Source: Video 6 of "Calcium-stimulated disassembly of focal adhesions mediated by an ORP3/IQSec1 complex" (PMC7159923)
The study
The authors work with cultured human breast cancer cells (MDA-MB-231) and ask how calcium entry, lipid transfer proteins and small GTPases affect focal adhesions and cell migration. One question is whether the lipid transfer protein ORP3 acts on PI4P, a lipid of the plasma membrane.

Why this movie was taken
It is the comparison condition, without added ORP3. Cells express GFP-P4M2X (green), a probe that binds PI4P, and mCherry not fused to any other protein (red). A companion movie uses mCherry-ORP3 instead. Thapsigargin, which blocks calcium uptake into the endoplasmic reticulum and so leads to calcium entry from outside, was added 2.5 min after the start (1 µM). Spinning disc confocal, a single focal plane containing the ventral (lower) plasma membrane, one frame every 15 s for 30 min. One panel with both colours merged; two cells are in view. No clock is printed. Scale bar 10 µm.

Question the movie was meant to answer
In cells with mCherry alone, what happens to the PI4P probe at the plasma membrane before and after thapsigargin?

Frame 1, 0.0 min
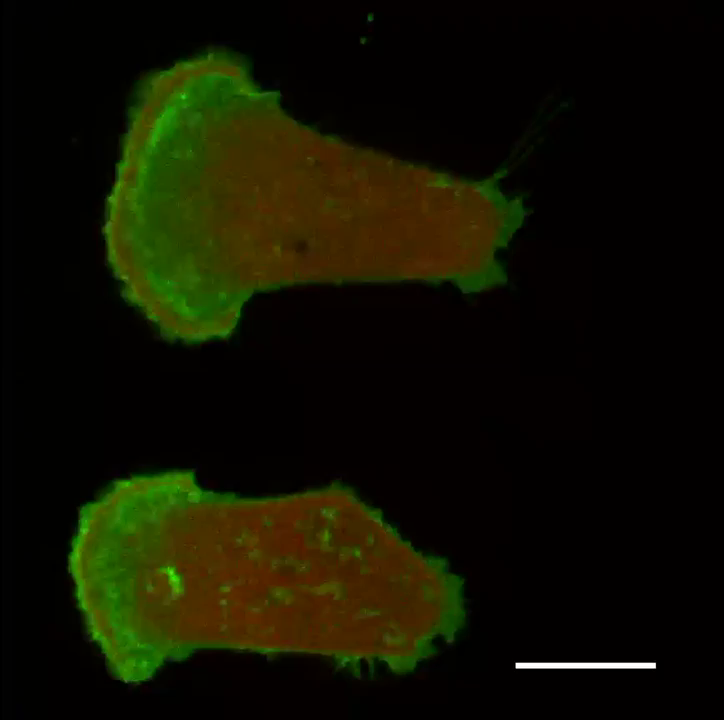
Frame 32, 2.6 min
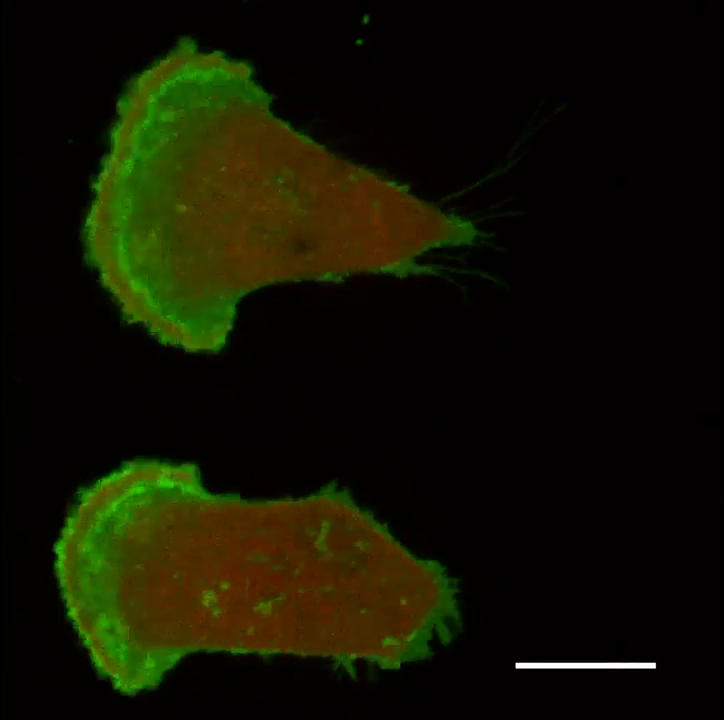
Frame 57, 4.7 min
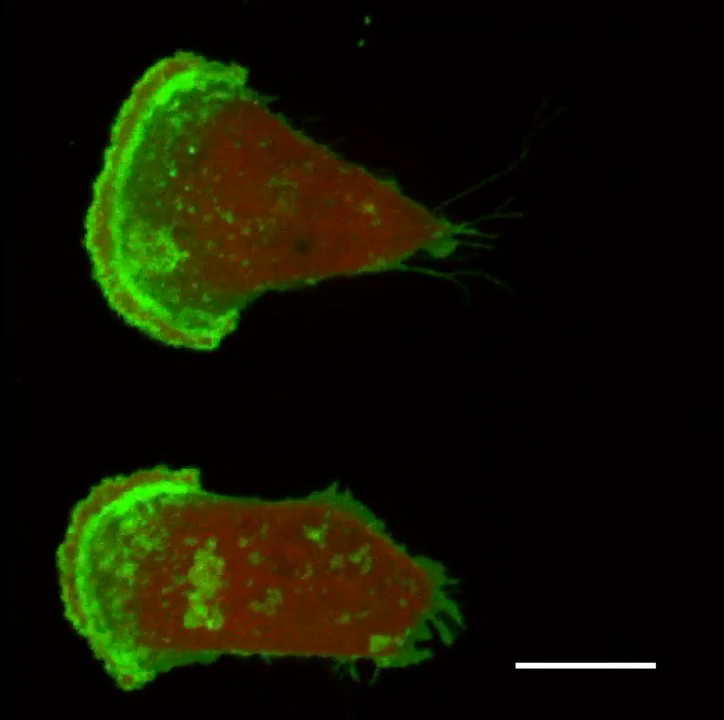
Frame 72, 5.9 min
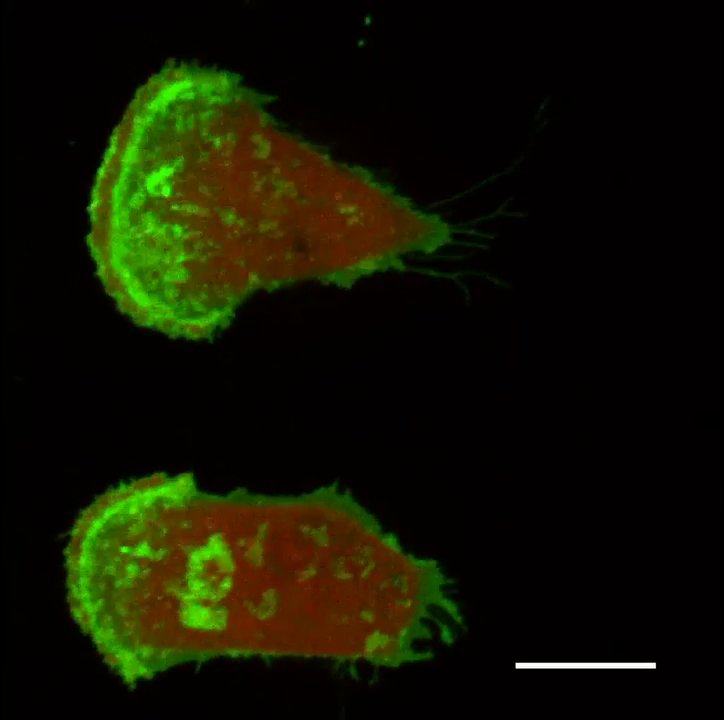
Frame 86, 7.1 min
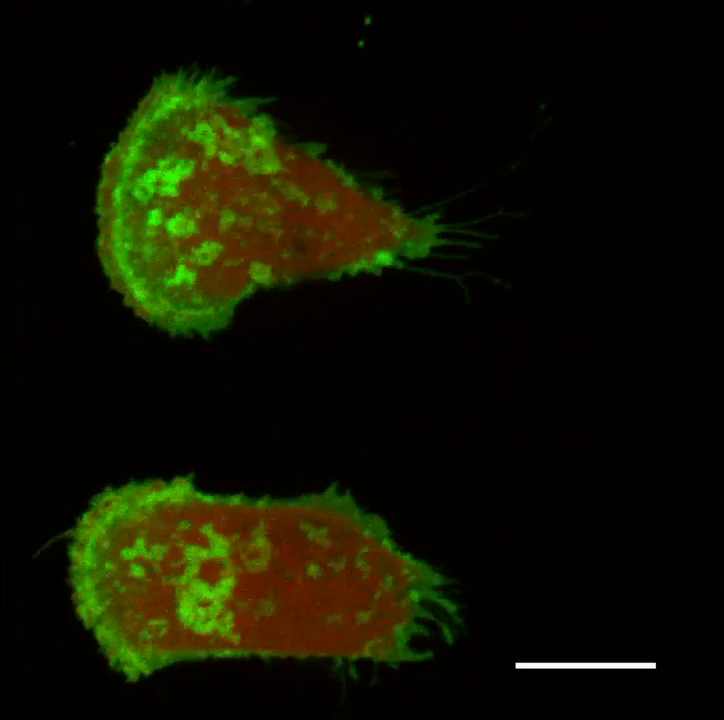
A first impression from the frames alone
PI4P probe gathers on the ventral membrane about a minute after thapsigargin, before the cells shrink. Seen: between about 3.4 and 5.1 min the lines behind both fronts, the lower cell's patches and a lacy patch in the upper cell's lamella brighten with P4M2X. The diffuse probe over the bodies fades, while mCherry does not. The frames at 2.6-3.4 min are soft, so part of the step is refocusing. However, the sharp pre-drug frame at 2.5 min is also clearly dimmer than 4.7 min. Measured shrinkage comes mainly after the gain begins, so crowding by contraction is unlikely to start it. Known: strong calcium-activated phospholipase C would be expected to consume phosphoinositides. Inference: PI4P is made or exposed faster than it is used, through PI 4-kinase activity, PI(4,5)P2 dephosphorylation, or loss of a competing binder. A transient gain in the control condition also matters for how any ORP3-dependent fall is normalised.

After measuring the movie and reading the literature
PI4P probe moves to membrane after thapsigargin
In both cells of one control movie, about a minute after thapsigargin and before the cells clearly shrink, the green PI4P probe drops in the diffuse cell body and brightens on parts of the lower membrane; the paper's own graph shows a small rise at this time although its text says the level does not change.

What could not be tested comes first. There is one control movie with two cells, no vehicle addition, no neutral membrane marker, no calcium sensor and no kinase block. Cause and mechanism are therefore inferred.

In 2 of 2 cells the PI4P probe redistributes between 3.5 and 5.1 min. In body regions fixed in space that never become patches, green falls 23% and 12% between 3.5 and 5.0 min, while regions that become bright gain about half or more. mCherry in the dim body rises only 5-7%. Total in-plane green rises 13-15%, mCherry 2-5%. The step begins about 1.1 min after thapsigargin.

Focus is the obvious artefact: the plane jumps at 2.6 min and recovers slowly. The movie has its own control, because focus also improved before the drug, with little change in bright green and a rise, not a fall, in the upper body. At matched sharpness the post-drug images are brighter in membrane regions and dimmer in the body, and blurring every frame leaves the gain. Area is still 0.99-1.03 of baseline at 4.25 min, so shrinkage does not start it.

Several measurements limit the claim. The whole fixed interior of the upper cell shows no net gain over mCherry, and the lower only a small one. Edges away from the front do not brighten. This is mainly a redistribution to particular places, not a uniform rise, and reshaping of membrane may contribute.

The likeliest biology is more probe bound to plasma membrane PI4P as calcium signalling begins; ORP3 and STIM1 gather in another cell over roughly the same period. Known routes include a calcineurin-dependent PI4P rise after receptor stimulation and calcium-driven conversion of PI(4,5)P2 to PI4P. Nothing here separates them from unmasking.

With ORP3 added (one cell), bright regions only dip and recover with refocusing and the body loses about 5% before the large fall. Whether ORP3 suppresses the gain is therefore open. ORP3 without its transfer domain shows no clear rise in Fig. 7F, which counts against generality.

The source paper plots a brief rise in Fig. 7B but says unchanged; mCherry rises more in that plot, which gives a reason for caution. A regional mean can also hide movement from body to membrane (inference). The conclusion that ORP3 removes PI4P is not weakened. Verdict: observation confirmed in two cells, mechanism open, a new setting of a known kind of response.

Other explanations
1. Refocusing. For: jump at 2.6 min and recovery to about 4.5 min. Against: images of equal sharpness differ, body green falls while mCherry does not, pre-drug refocusing had small effect. About 8% as main cause; it certainly alters contrast.
2. Membrane topography: folding behind ruffling fronts, ventral membrane moving into the plane, haze from other membrane leaving it. For: patches enlarge, edges elsewhere do not gain, little net ratio gain in the upper interior. Against: mCherry hardly mirrors green (local correlation -0.28 to +0.15) and body loss is broad. A neutral membrane marker is needed. About 25% as a major share.
3. PI(4,5)P2 dephosphorylation to PI4P, shown with the same type of 2xP4M probe in chromaffin cells. That takes milliseconds to seconds; calcium timing here is unknown. About 20%.
4. Unmasking or slower use of existing PI4P. Untested, about 10%.
5. Crowding by contraction. Area was 0.99-1.03 when the gain was well under way: not the start, likely a contributor after about 5 min.
6. Colour bleed, saturation or display scaling: under 3%. Unknown black offset makes percentages approximate.

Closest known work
Nearest: PMC8523714 (opened, passages). Plasma membrane PI4P, P4M BRET sensor, rises transiently after M3 receptor stimulation in HEK293T, reduced by calcineurin inhibitors; it cites a PKC-dependent rise with PMA. Differs: receptor agonist, bulk signal, no thapsigargin.
PMC12526769 (opened, passages): calcium influx raises 2xP4M-EGFP at the bottom membrane of chromaffin cells through synaptojanin. Differs: depolarisation, secretory cell, much faster.
PMC4705955 (opened, passages): store-operated calcium entry supports PI4P to PI(4,5)P2 conversion in RBL cells, which would tend to consume PI4P.
PMC7159923 (source, opened): plots a small rise but reports no change.
The original PKC/BRET report cited in PMC8523714 was not found in the open collection.
Left as new: the time order and pattern (body loss with gain at the line behind the front and at ventral patches) after thapsigargin, in 2 cells.

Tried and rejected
Focus as sole cause: rejected by matched sharpness and blur. Contraction as the start: rejected by area timing. Saturation: none. Selection by brightness in each frame: checked with fixed regions; body loss stays. Uniform membrane-wide gain: not supported. Edge regions as membrane reference: unreliable because fronts move. Rear-fringe box: failed. Repeat in Video 7: not found. Direct report of thapsigargin raising plasma membrane PI4P: none found in nine title and abstract searches.

